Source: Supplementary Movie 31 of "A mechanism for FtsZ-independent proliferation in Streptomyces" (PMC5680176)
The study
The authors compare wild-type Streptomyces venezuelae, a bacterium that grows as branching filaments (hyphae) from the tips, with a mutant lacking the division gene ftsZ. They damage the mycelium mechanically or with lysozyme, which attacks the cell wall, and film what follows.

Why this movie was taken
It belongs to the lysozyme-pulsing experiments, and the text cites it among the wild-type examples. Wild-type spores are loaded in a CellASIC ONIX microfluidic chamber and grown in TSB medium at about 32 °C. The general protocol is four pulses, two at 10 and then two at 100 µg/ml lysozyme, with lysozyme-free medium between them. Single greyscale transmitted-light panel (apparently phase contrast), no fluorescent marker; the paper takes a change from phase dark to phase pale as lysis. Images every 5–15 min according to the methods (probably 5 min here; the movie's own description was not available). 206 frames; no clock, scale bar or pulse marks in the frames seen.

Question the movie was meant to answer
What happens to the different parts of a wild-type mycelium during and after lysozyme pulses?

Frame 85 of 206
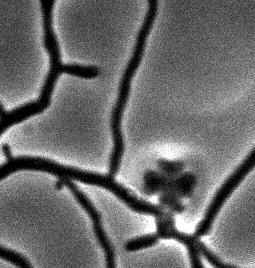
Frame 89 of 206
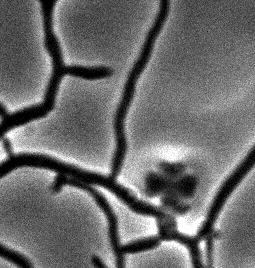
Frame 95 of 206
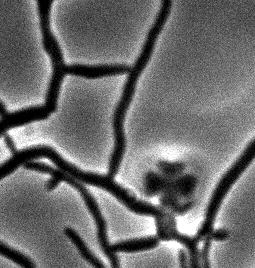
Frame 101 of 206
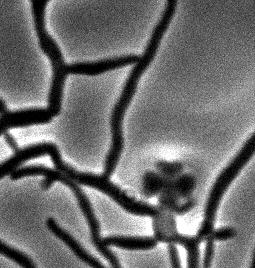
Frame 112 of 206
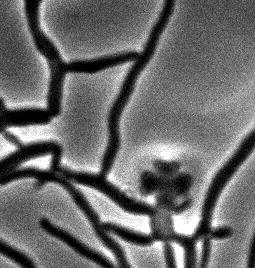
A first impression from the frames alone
Lysis stops at or beside both places where hyphae had earlier folded abruptly. Seen: the second hypha folds between 81 and 82 and the first between 91 and 92, without paling. Tens of frames later the second hypha's stem empties up to its fold (135-136), and the first hypha's outer limb empties up to the region of its fold (130-132), while the limbs beyond stay dark with blunt ends. Known: vegetative cross-walls divide hyphae without separating them. Inference: a cross-wall site may be a mechanical hinge where a crowded hypha buckles, or a kink may pinch the hypha and lead to sealing there. Either would link colony mechanics to where damage is contained. There are only two cases, and no partition is resolved.

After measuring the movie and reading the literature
Filament folded suddenly where lysis later stopped
In one of two suddenly folding bacterial filaments in this movie, cell death four and a half hours later stopped at the fold; in the other the fold was only a temporary border, and none of five other movies showed another case.

What could not be tested comes first. No membrane or division protein is labelled here, no rate is known for chance agreement between folds and partitions, and no abrupt fold was scored in the ftsZ mutant. Whether a partition caused either fold, or the fold caused the partition, therefore stays open.

When lysozyme weakens the wall, a burst spreads until something closes the hypha. The source paper shows that in wild type this is usually a cross-wall or a branch base. The claim was that lysis in Movie 31 stopped at both of two abrupt folds. It holds lastingly for 1 of 2.

The second hypha is straight to within 8 degrees until frame 81 and bent by 28 degrees in frame 82. Its stem empties between 135 and 136, four and a half hours later, and the pale edge lies at the corner to within a few pixels. In the fold frame itself the branch-side limb narrows by 0.72 pixels, about three times the usual frame-to-frame scatter, while the outer limb does not. The grey difference between the limbs rises from 3-4 before the fold to nearly 19 before lysis. This fits two compartments separate from the time of folding, but that is inference. Against it, the narrowing reversed within about 15 frames, some difference existed earlier, and no distinct notch precedes the fold. Lysozyme pulses are also given at higher pressure, which might push a hypha over; the pulse times are unknown.

The first hypha differs from the first reader's account. Its folded limb pales first, from about frame 112, while the outer limb stays dark until 131. The fold is a border for about 15 frames and then has pale hypha on both sides; the lasting dark end is 40-45 pixels beyond it.

In 0 of 5 other movies did I see a further case. Wild-type lysis also stops where there is no abrupt fold, and a branch in Movie 30 bends slowly without a border. In the mutant, lysis passes nearly all bends, but those were mostly made by tip growth.

Containment at cross-walls is the paper's own result. What is left as new is one hypha in which a sudden fold coincides with the later border; five searches found no report of it. Filming a membrane dye and labelled FtsZ while hyphae fold, in wild type and mutant, would show which comes first.

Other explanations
(1) The kink came first and pinched the hypha or led to a partition there (about 0.25). For: the notch is clear only after the fold and deepens. Against: the sides differ in width and grey from the fold frame on, although this could itself be the pinch. (2) Coincidence of a fold and a cross-wall (about 0.2). For: only 1 of 2 folds gives lasting containment, and many borders lie on straight parts or branch bases. Against: agreement to within a few pixels. (3) Flow or pressure pushed the hypha over: pulses are given at 10 psi for 20 min against 2 psi otherwise, and the field shifts 1.7 px at frame 82. This could explain why the fold is abrupt and is compatible with any of the above; pulse times are not given, so it is untested. (4) Stretch or optical change: the measured path lengthens from 71.5 to 77 px at frame 82, so thinning of one limb might be stretch, halo or focus (about 0.05 as the whole explanation; it cannot make the later stepwise lysis edge). (5) Hypha 1 only: a short leaking compartment collapsed between stiffer parts; untested.

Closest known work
Nearest: PMC5680176 (opened; the source). Same: lysis confined by cross-walls in wild type, near-total lysis in the ftsZ mutant. What is left as new: one hypha whose abrupt fold coincides with the later border, with a one-sided width change in the fold frame. PMC8748795 (opened, passages only): without SepX there are no cross-walls and lysis is frequent; no folding in the passages returned. PMC4990651 (opened, passages only): cross-membranes separate live and dying segments; no folding in the passages returned. PMC11481543 (not opened, abstract opening only): cell shape and septum positioning in a cglA mutant. Title-and-abstract searches for hinges, kinks, buckling, stiffness and septum placement returned no report of Streptomyces folding at cross-walls; absence there is weak evidence.

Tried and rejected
A notch before frame 82: not found beyond ripple, so the order of partition and fold is not proven. Movie 30's wavy branch as a further case: bend rises only from 18 to 36 degrees over about 100 frames, no step at the apex. Movie 28 frame by frame: its lysed segment (61-65) ends on straight stretches and at the spore body, with no fold. The mutant as a control for folding: its bends are mostly made by tip growth, so it tests bends and not abrupt folds. A limb-angle fit for hypha 1 failed because of the crossing hypha. My earlier statement that the two limbs change in opposite directions is dropped: the outer limb's step (+0.18 px) is within noise.

